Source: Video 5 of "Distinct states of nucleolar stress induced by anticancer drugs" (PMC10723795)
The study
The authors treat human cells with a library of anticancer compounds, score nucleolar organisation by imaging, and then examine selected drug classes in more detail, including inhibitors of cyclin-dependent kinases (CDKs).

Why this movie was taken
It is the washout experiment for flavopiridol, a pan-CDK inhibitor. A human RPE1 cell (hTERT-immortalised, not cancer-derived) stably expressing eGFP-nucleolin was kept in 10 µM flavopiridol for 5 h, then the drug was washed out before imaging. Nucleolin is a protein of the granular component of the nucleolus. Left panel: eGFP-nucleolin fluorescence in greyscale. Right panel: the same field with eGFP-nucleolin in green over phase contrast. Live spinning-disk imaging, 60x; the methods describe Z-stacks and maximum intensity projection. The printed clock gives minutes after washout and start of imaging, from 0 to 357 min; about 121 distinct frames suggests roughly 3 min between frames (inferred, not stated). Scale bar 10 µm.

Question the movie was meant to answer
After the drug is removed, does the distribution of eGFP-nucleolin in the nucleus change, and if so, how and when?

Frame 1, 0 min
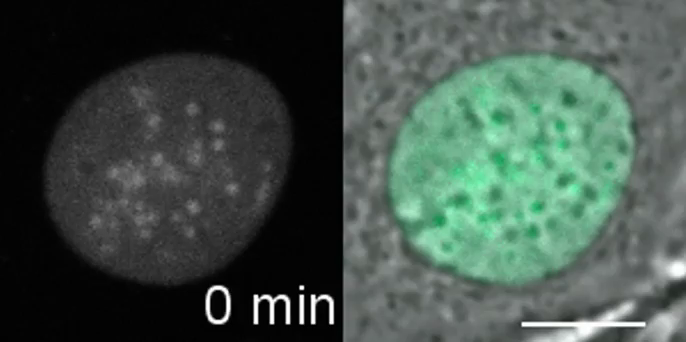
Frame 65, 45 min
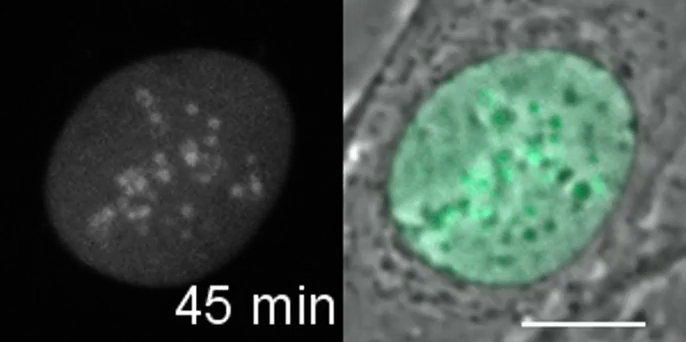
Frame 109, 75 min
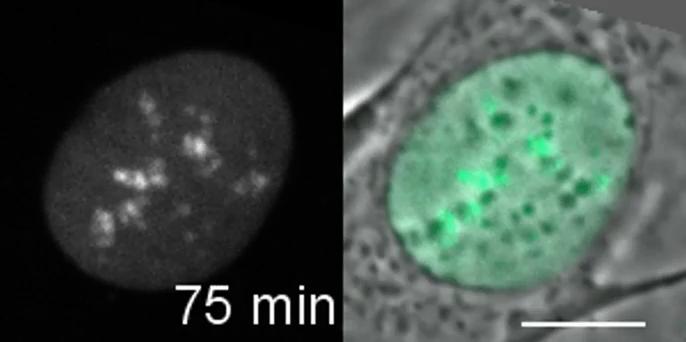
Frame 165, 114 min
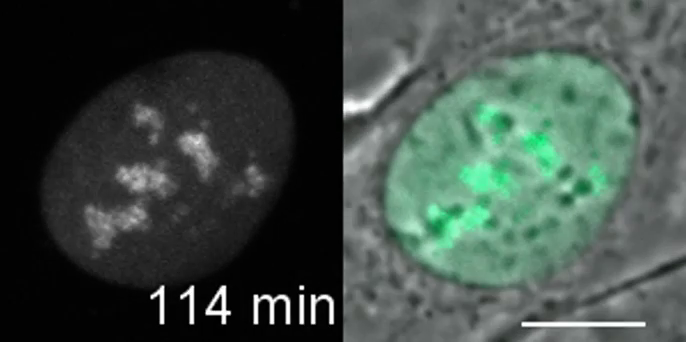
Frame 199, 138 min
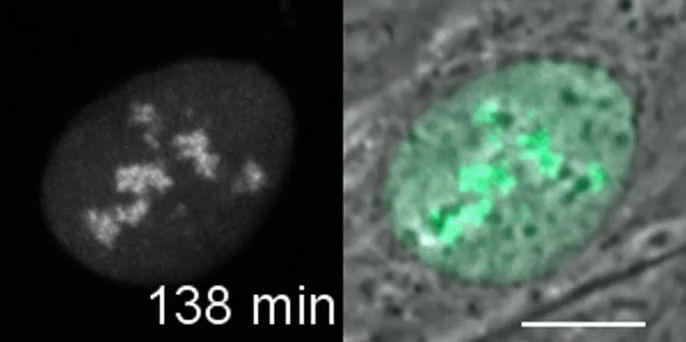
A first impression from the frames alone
The final territory map is already prefigured in the dispersed state. Seen: at 0 min the weak foci already form loose clusters beside one nuclear edge, at the centre, in the middle, near one nuclear end and at the site of the smallest patch. The territories at 114 min occupy approximately these places, and isolated foci between them fade. Inference: drug-dispersed nucleoli may keep a positional memory, perhaps because unravelled rDNA stays in its chromosomal neighbourhood, so recovery refills old sites and does not nucleate at random. Established: human rDNA lies on five chromosome pairs, and a few dozen foci exceeds ten arrays, so several foci per array is plausible. An alternative is that the foci are simply the brightest remnants, and bright remnants grow.

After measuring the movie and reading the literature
Nucleoli regrow where faint clusters lay, one cell
In the one cell filmed after a drug that scatters nucleolar protein was removed, nucleoli regrew mostly where clusters of faint leftover spots already lay; whether these were the places held before the drug was not filmed.

What is missing comes first. No cell was filmed before drug, during drug and after washout; rDNA was not labelled in the washout; and there is one washout cell. Whether nucleoli return to their pre-drug places is therefore untested.

What is seen is narrower. Five hours of flavopiridol leave eGFP-nucleolin mostly diffuse, with 37 measurable foci up to about twice the nucleoplasmic level. After normalising the nucleus for shape and intensity, the first image predicts the patches at 114 min: AUC 0.87, against at most 0.83 for 137 turned or mirrored copies of the map. A blind prediction overlaps the patches with Dice 0.63, best null 0.51. Three of four patches were already brighter than their surroundings.

Several measurements cut against the reader's wording. The fourth patch, at the nuclear edge, was not prefigured above its ring. Counted singly, foci are not enriched in patches beyond the null (21 of 37). Of four solitary foci followed, two dim and two hold steady, one perhaps joining a patch. The 114-min map is not final: patches keep fusing and Dice drops to 0.45 by 357 min, 0.63 after rotation.

What decides which foci grow? At 45 min a focus's own brightness is the better predictor; by 114 min its surroundings are, and brightness adds nothing. That speaks against 'the brightest remnants grow' as the eventual rule, but simple coalescence of close neighbours would look the same and is not excluded.

Other cells, filmed during drug addition, give mixed support. Nucleolin in Video 3 and UBF in Video 4 stay at pre-drug sites to about 3 h. NPM1 in Video 7, the only one reaching 5 h, ends inside the null. I still favour rDNA that unravels without leaving its neighbourhood, at about 65%; this is inference.

The paper prints stills of this same cell and calls the effect reversible, and it describes a persistent extended rDNA scaffold. It does not compare positions. The nearest published result is nucleolin returning, after osmotic stress, to the area that kept PQBP5; nucleation at rDNA is established. What remains new is the washout setting, the measured overlap in one cell, and solitary foci that do not grow. Labelling UBF or Treacle through drug and washout in many cells would decide it.

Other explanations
1. Neighbouring droplets coalesce or ripen with no DNA anchor (about 25%).
- For: patches merge; an annulus around a focus inside a future patch is bright almost by definition; solitary foci stall or dim; one drifts toward a patch.
- Against: patch means rise while median nucleoplasm falls, which fits supply from the diffuse pool, though bleaching also lowers the median; the edge site grows without a bright start. Not excluded.

2. Brightest remnants simply grow (about 7% as the main rule by 114 min).
- For: rho 0.41 with final brightness; inside foci started brighter than outside ones (median 1.90 against 1.55, p 0.006); partial correlation 0.59 at 45 min.
- Against: partial correlation 0.00 at 114 min; at least 3 of 4 bright solitary foci do not grow.

3. Artefact or central bias (about 3%).
- Drift, repeats and bleaching were handled; central bias is answered by the rotation null. The focus loss near 306 min lies outside the interval.

Not a separate rival: incomplete dispersal. Foci about 1.4-2.2 x nucleoplasm survive 5 h of drug, so 'memory' may be persistence of remnants. This is compatible with the main explanation and with rival 1.

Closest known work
- PMC9813255 (opened in passages), nearest: HeLa under osmotic stress. Nucleolin and fibrillarin disperse, then reassemble in the area that retained PQBP5/NOL10; the authors say higher-order chromatin keeps the positions. Same: nucleolin leaves and returns to a retained site. Differs: 20 min osmotic stress, a marked anchor, sequential sampling.
- What is left as new: CDK-inhibitor washout instead of osmotic stress, a measured overlap between residual clusters and regrown patches in one cell, and solitary foci that do not grow.
- PMC10723795 (source, opened): same cell and drug; reversibility and persistent rDNA scaffold, no positional analysis.
- PMC8942980 (opened in passages): nucleoli re-form around individual rDNA arrays after mitosis, then fuse; RPL5 bundles arrays. No CDK-inhibitor washout.
- PMC7229746 (opened in passages): nucleoli form around NORs; rDNA moves with caps after actinomycin D. No recovery experiment.
- PMC7140423 (opened in passages): overview; nucleolus nucleated at rDNA.
- Older DRB and CDK-inhibitor 'necklace' work is remembered only; searches 14, 15, 21, 24 and 25 did not return it, so prior washout reports cannot be ruled out.

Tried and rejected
- First focus detection gave 79 peaks, many rim or noise, and the tracker jumped into patches. Replaced by a brightness cut and inner disk (37 foci), with fate read in place.
- Phase-dark compact foci fail and diffuse ones grow: not supported (phase p 0.89, sharpness p 0.42).
- All isolated foci vanish: not supported; 2 of 4 near-flat when followed.
- Share of foci inside patches as evidence: 21 of 37, not above the rotation maximum.
- Granular-component droplets as a faithful marker of old sites at 5 h: not supported by Video 7.

